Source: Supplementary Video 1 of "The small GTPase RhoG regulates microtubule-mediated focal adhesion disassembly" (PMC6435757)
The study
The authors stably silence RhoG with shRNA in SUM159 human breast cancer cells and compare these cells with controls, looking at focal adhesions (the contacts that link the cell to the surface beneath it), the cytoskeleton and cell protrusions.

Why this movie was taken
It is the control half of a control/knockdown pair used to measure adhesion assembly and disassembly. The cells carry a non-targeting shRNA, so RhoG is not silenced. They express GFP-paxillin (green), which marks focal adhesions; diffuse green is also present in the cell body. It is a single-panel live confocal recording (Leica SP8, 63x oil objective) of cells in a glass-bottom dish. Frames are 10 s apart, 250 frames in all; the printed clock (min:sec) runs from 00:00 to 41:30. Scale bar 5 µm. No drug or other treatment during filming is stated.

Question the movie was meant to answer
How do individual paxillin-marked adhesions in control cells behave over about 40 minutes, in brightness, size, position and persistence?

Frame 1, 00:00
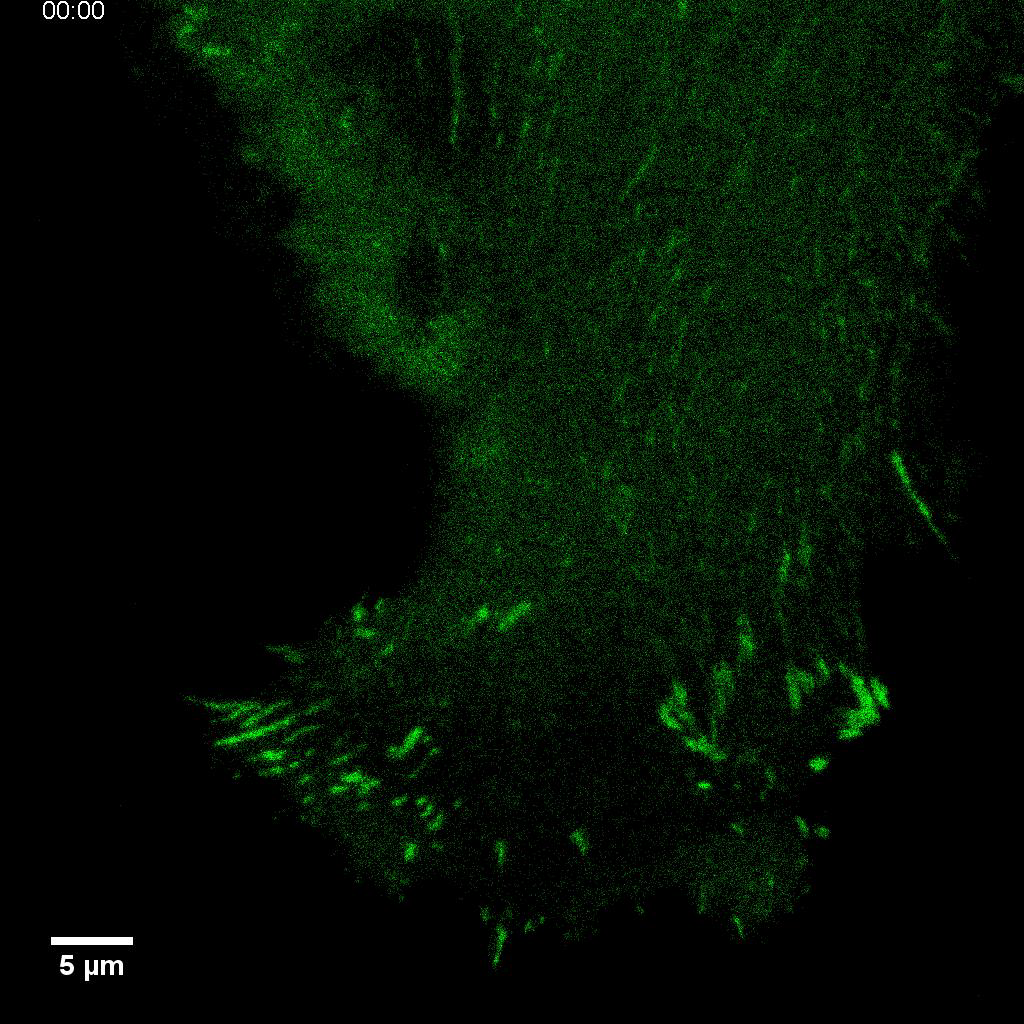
This SUM159 breast cancer cell grips the glass through focal adhesions, where integrins bind matrix outside and, through talin, vinculin and other adaptors, connect to contractile actin bundles inside. Paxillin is a scaffold in these plaques that recruits FAK and regulators of Rac and Rho. GFP-paxillin brightness therefore reports how much scaffold has gathered at a site, while the diffuse signal is mostly the unbound cytoplasmic pool. In migrating cells generally, small adhesions form under a protruding edge; some disassemble within minutes, while others elongate under actomyosin tension. With RhoG intact, this cell sets the baseline for those assembly and disassembly rates.

At the start, the cell holds adhesions of apparently different maturity. Its broad, fan-shaped end carries most of the strong ones: long, roughly parallel plaques at one corner, dense clusters at the opposite corner, and small, probably younger dots and short streaks toward the outer margin. The fan is probably a lamella, though one frame cannot show whether it is advancing. Fainter streaks under the cell body run largely along its long axis, suggesting alignment with stress fibres. The concave flank between anchored regions has almost no plaques, as expected for an unattached edge under tension; above it, the margin holds mainly diffuse paxillin beside a very faint, thin fringe.

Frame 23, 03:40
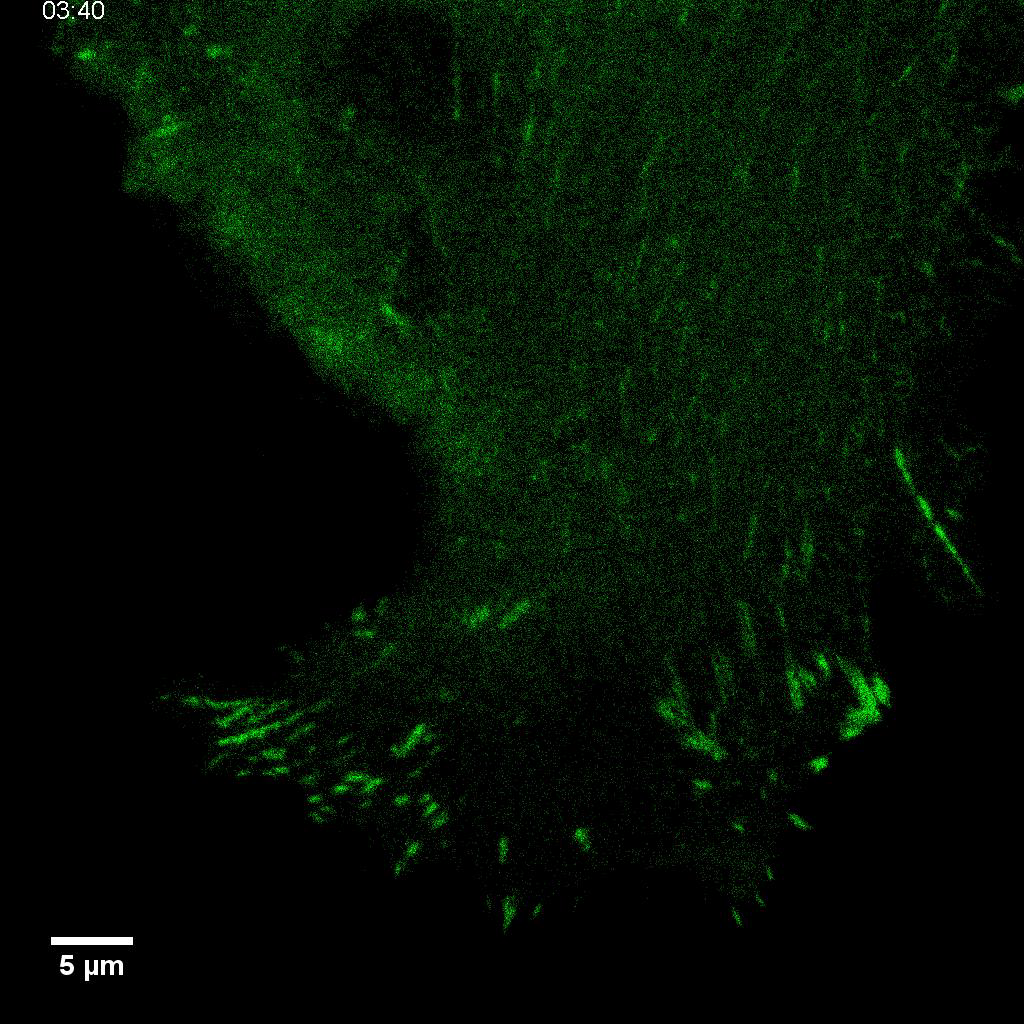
The cell is protruding along the flank above the concavity, while the outer margin of its fan draws back. Near the top of the view the flank's paxillin-filled cytoplasm moves out by several micrometres, into the zone where only a faint fringe lay, probably as Rac- and Arp2/3-driven actin growth spreads the membrane and cytoplasm follows. A new adhesion is visible inside that fringe by about 01:10 and brightens by 02:30, so paxillin gathers as the sheet extends; another appears farther back, beside a dim region, from about 01:50.

At the fan, the outermost plaque ends up about 2.5 µm inward and the diffuse patch beside it shrinks. Both ends of the plaque move inward while it stays compact, so it is gliding under what is probably actomyosin tension, although losing paxillin outside while adding it inside would look the same. The corner plaques mostly persist, so the fan stays anchored. On the opposite flank, the long isolated streak extends 2–3 µm outward, its inner end nearly fixed, suggesting growth rather than sliding.

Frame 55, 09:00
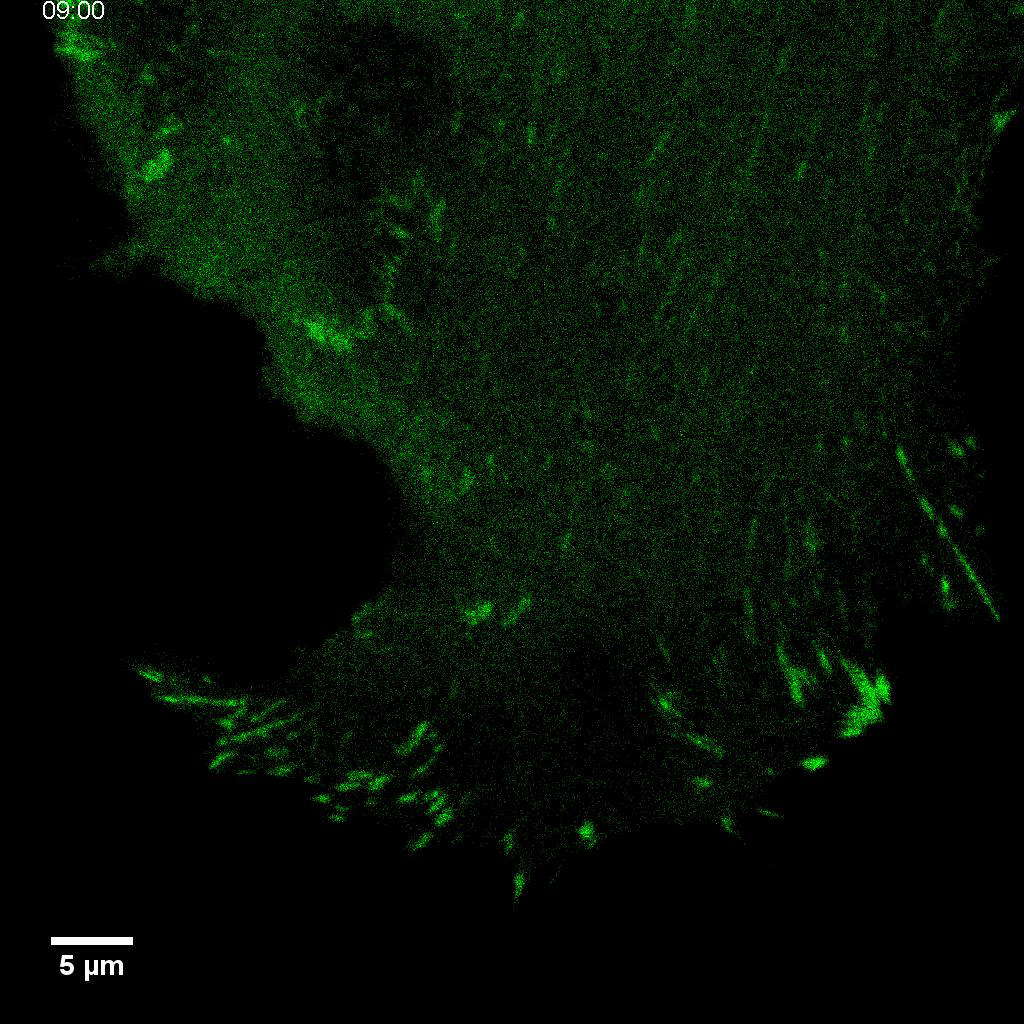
The cell is turning its advancing flank into an anchored protrusion. The margin moves out another 3–4 µm, and behind it the diffuse paxillin patch resolves into short, discrete adhesions by about 06:20, which then brighten in place. Since the edge moves on while they stay put, they are probably coupled to matrix for now. Nearer the top of the view, a second plaque appears at about 05:30 and enlarges as its older neighbour shrinks, so assembly and disassembly run only a few micrometres apart. Small adhesions also accumulate in a branching chain beside the dim region, well behind the edge.

The fan still retracts at its middle: the outermost plaque glides nearly 2 µm farther in without breaking up, and plaques just inside the stable, dense corner thin and fade, probably by net paxillin loss. The opposite corner instead adds a streak at its tip. The isolated streak lengthens nearly 3 µm more until about 06:00 and then stops, its inner end still fixed, supporting growth over sliding.

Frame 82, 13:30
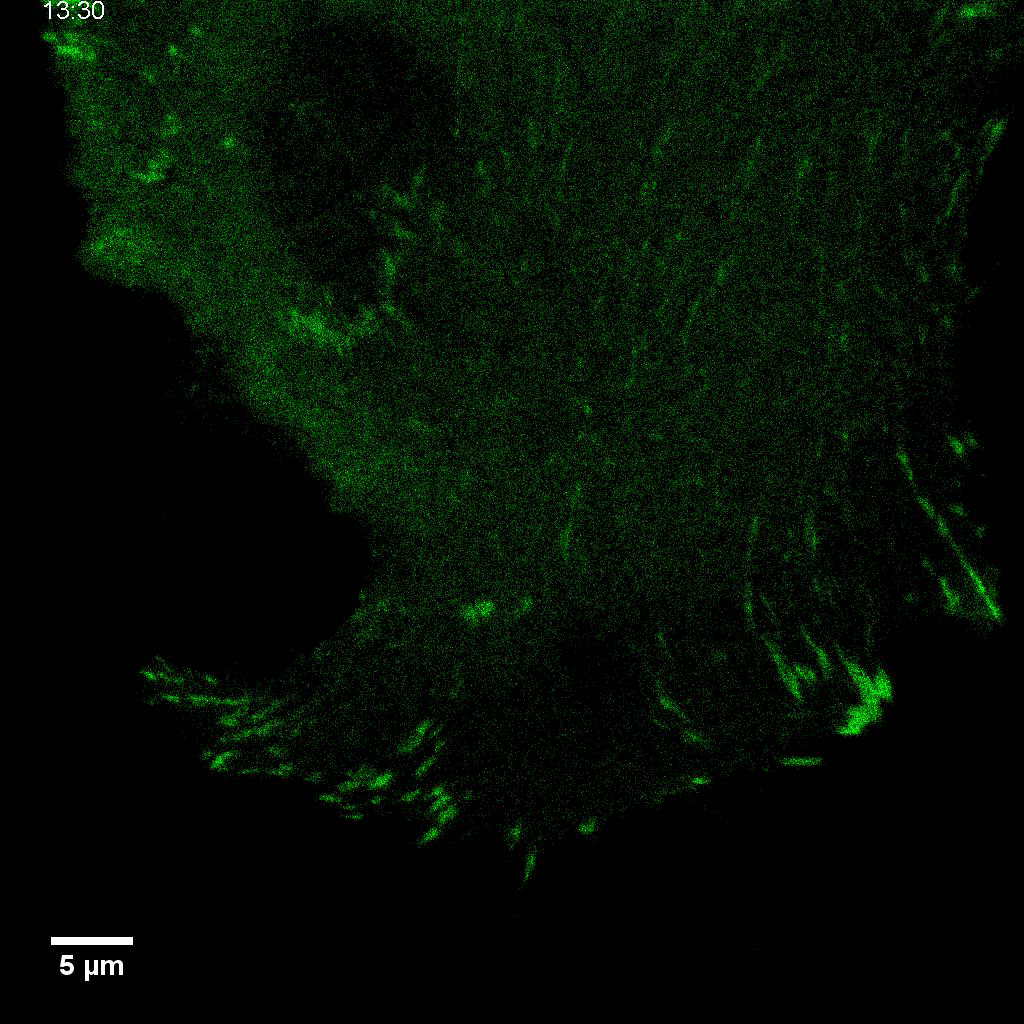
The cell keeps advancing its flank but is not keeping all the adhesions it built there. The margin toward the concavity moves out another 2–4 µm, and the notch beside a thin projection near the top fills, leaving a blunt lobe with a diffuse paxillin patch by about 12:00. Behind it, the large cluster spreads and dims from about 11:20, the older plaque above shrinks, and small spots nearer the concavity are lost. Many front contacts therefore turn over as the edge passes, perhaps through FAK–Src signalling, which this movie cannot show. The dim region is by now a smooth oval about 14 by 17 µm, probably the nucleus lying close to the substrate, and the branching chain of adhesions lines its rim.

The fan's outer margin contracts further. Two small plaques disappear, and a compact one near the dense corner becomes a thin streak along the edge, probably reshaped by tension from marginal actin cables. The dense corner persists. The isolated streak's tip stays where it stopped; its outer half thickens while its inner half thins, so paxillin redistributes toward the tip.

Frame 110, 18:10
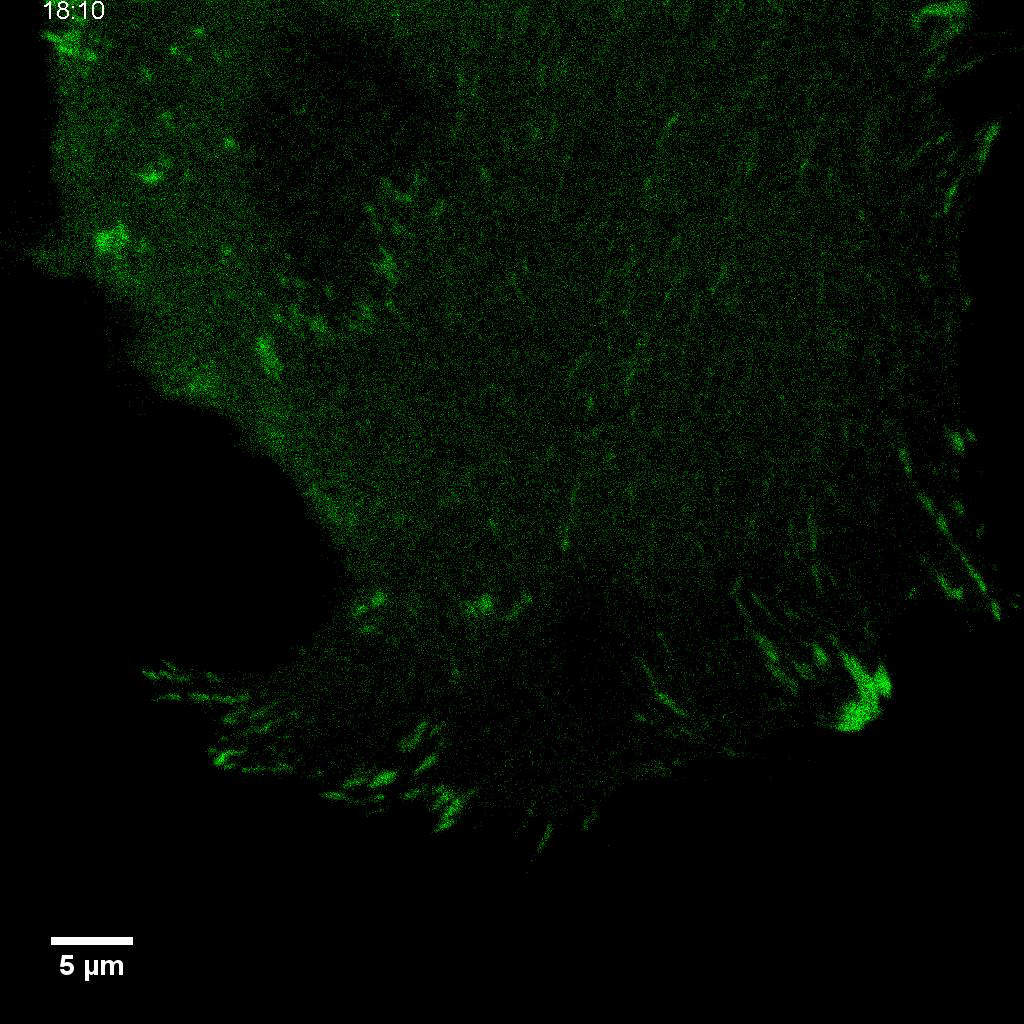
The cell advances its flank and repeatedly builds adhesions just behind the edge, starting from a loose paxillin patch that condenses into a plaque. The blunt lobe's patch becomes a compact, bright adhesion between about 14:20 and 15:50. A second plaque emerges where faint paxillin lay beside the fading large cluster by 15:50, and persists. The margin beyond it moves out up to about 5 µm, where another diffuse patch has gathered by 17:20. This probably reflects clustering of newly bound integrins, then actin-coupled compaction. Short plaques also brighten at the fan-side end of the concavity by about 15:10, beside sites where earlier spots had faded, renewing the anchorage of that edge.

The fan keeps withdrawing. Its outermost plaque glides nearly 2 µm farther in, and the marginal streak near the dense corner fades out, so reshaping by tension did not preserve it. The plaques at the fan's other corner dim markedly, and the isolated streak dims and breaks up along its length; the dense corner stays bright, which argues against bleaching alone. Adhesions thus lose paxillin selectively here while new ones form on the flank.

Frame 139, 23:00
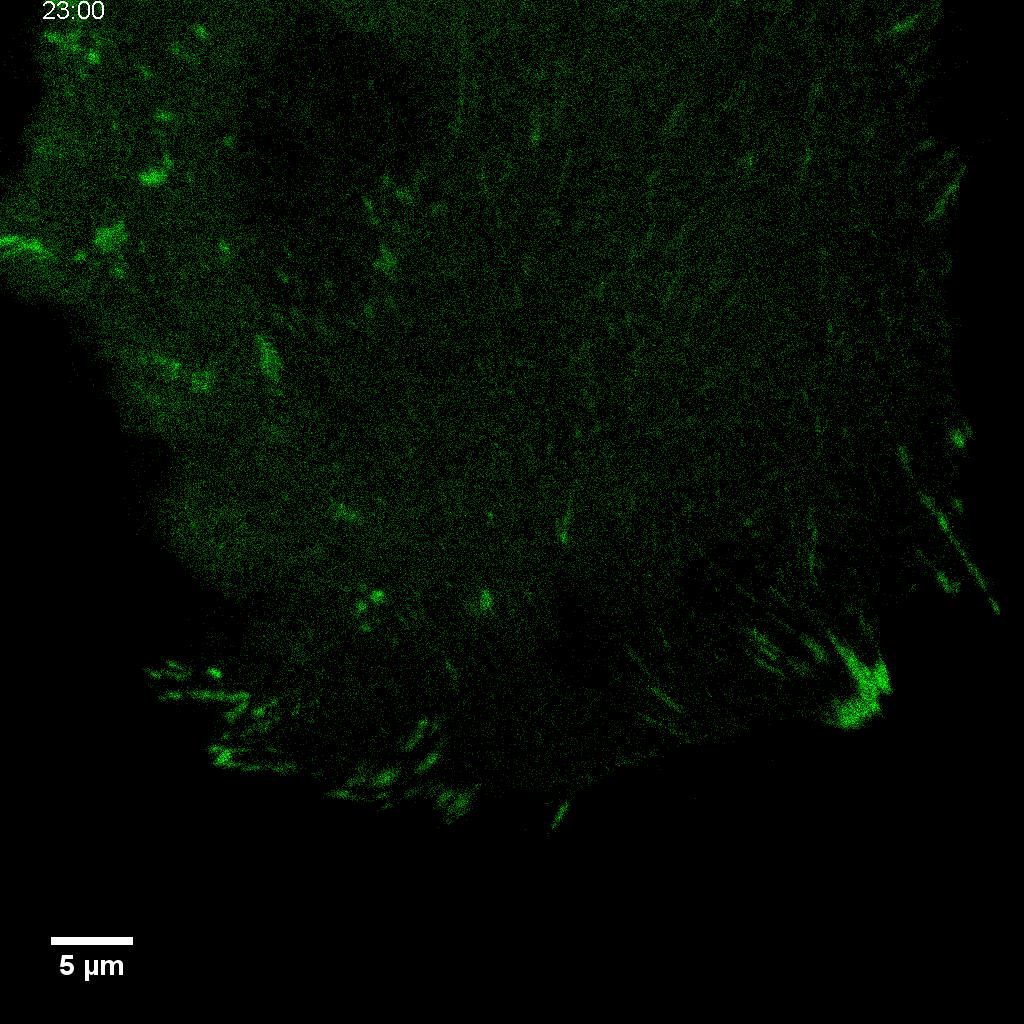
The cell has turned its concave, tension-shaped edge into its fastest protrusion. A faint fringe enters the concavity by 19:00, widens by 19:50 and fills with paxillin-containing cytoplasm from 20:40, carrying the margin up to about 9 µm outward. This probably reflects local branched-actin growth overcoming contractile tension. A small adhesion appears by 21:20 near the former margin, while most of the new lobe still has only diffuse paxillin, so here the sheet outruns plaque assembly.

Farther along the flank, the latest diffuse patch resolves into two static plaques by 20:40, repeating the condensation sequence. The thin projection broadens, and paxillin gathers along it into a bright streak by 23:00. Meanwhile, part of the chain beside the dim region fades.

On the opposite flank, the upper margin withdraws and its adhesions shift inward by about 3 µm or shrink, suggesting a swing in polarity toward the advancing side. The isolated streak persists, so its earlier dimming did not commit it to disassembly.

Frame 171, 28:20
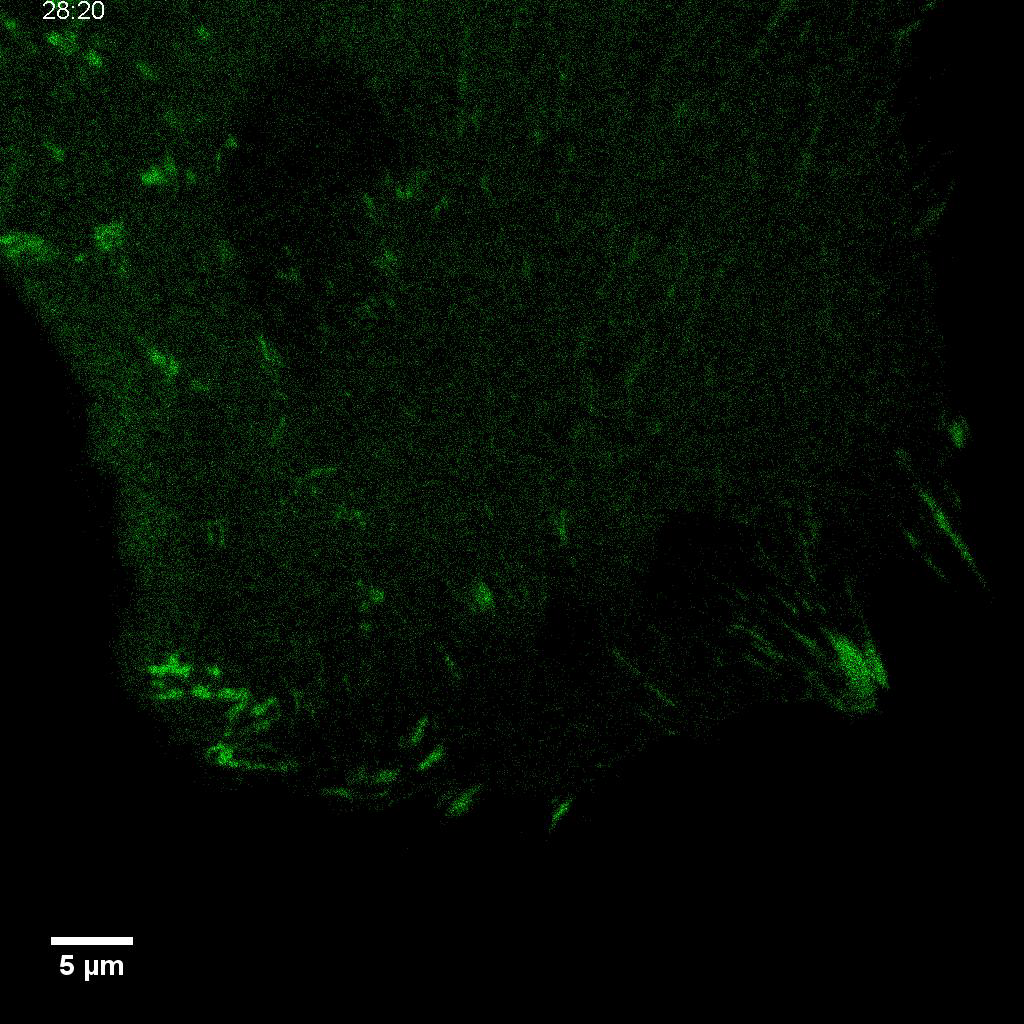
The cell completes its switch at the former concavity, which is now a convex leading edge. The margin advances up to about 8 µm, closing the last notch by 28:20 and spreading past the corner plaques. Those plaques stay put and the upper group brightens and merges from 24:50, so this older anchor gains paxillin as the sheet overtakes it. Probably it helps the new actin push against the substrate and recruits scaffold as load rises.

The lobe itself is still sparsely anchored: a small paired or ring-like adhesion appears by 25:40, minutes after the sheet arrived, and is still there at 28:20. Along the flank, one plaque condenses while its neighbour fades. Nearer the top, the gap above the projection fills and its streak broadens.

The opposite side weakens. The upper margin and its streaks recede, the isolated streak's tip thins, and from about 25:00 the long-stable dense corner dims, chiefly at its outer end, and draws in 1–2 µm. With the other corner brightening, bleaching alone is unlikely; this supports the polarity swing.

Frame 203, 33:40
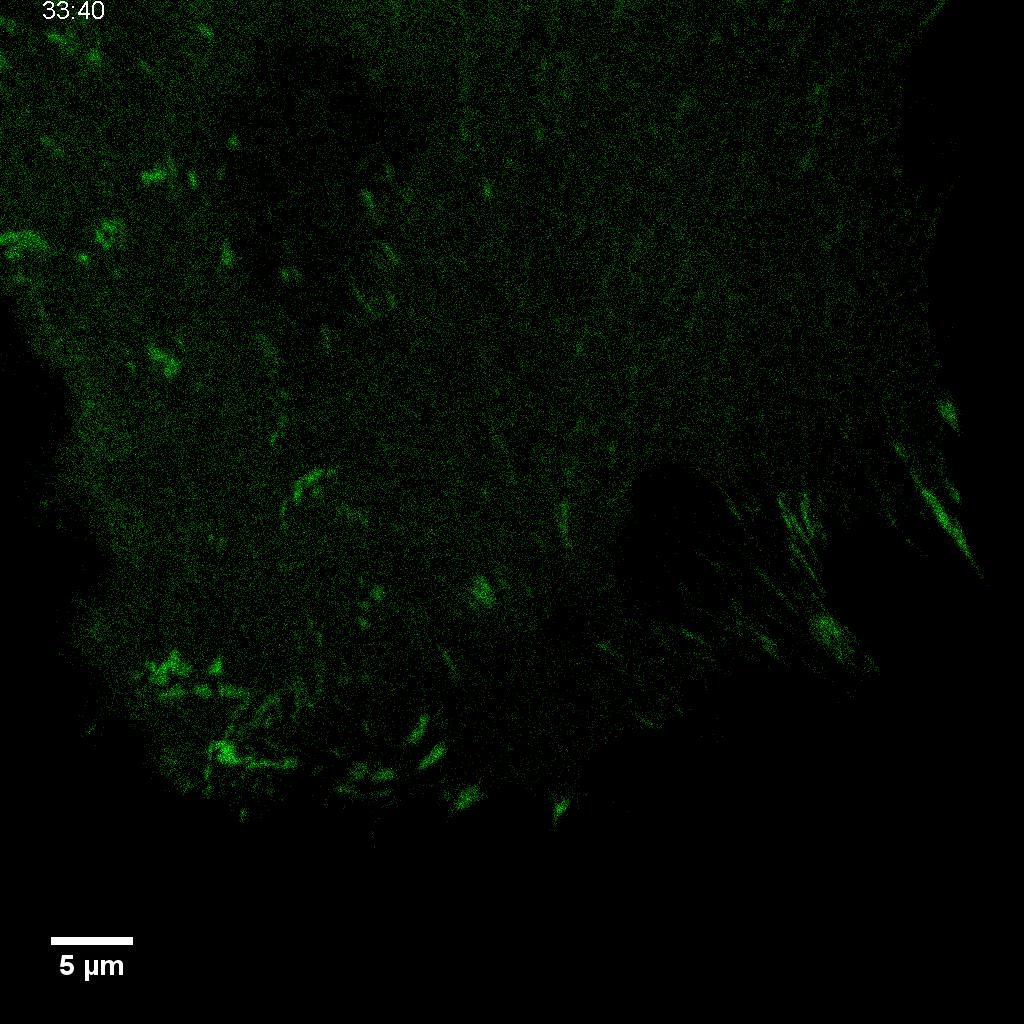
The cell is now dismantling its longest-lasting anchor, the dense corner. The cluster dims and narrows steadily, faster from about 30:10, and by 33:40 a smaller remnant sits roughly 3 µm inward, with faint paxillin left at the old tip. Its bright centre shifts at only about 0.5 µm per minute, through scaffold loss at the outer end combined with slow inward gliding. Thin streaks several micrometres inside it brighten from 29:10, most strongly after 32:00, and creep inward along the same axis. This fits contractile bundles that pull a weakening contact inward while loading the sites behind it, although no force is reported here. The neighbouring isolated streak nearly holds position and brightens while its thinner companion fades, so release is selective, not a uniform collapse of this side.

On the advancing side, small lobes spread beyond the corner plaques from about 30:10, and the flank margin moves out 2–3 µm, mostly after 32:50. Plaques here largely stay put, and a curved adhesion far behind the edge strengthens from 29:10. The paired adhesion in the lobe fades by about 31:00–33:00, so it lasted well under ten minutes.

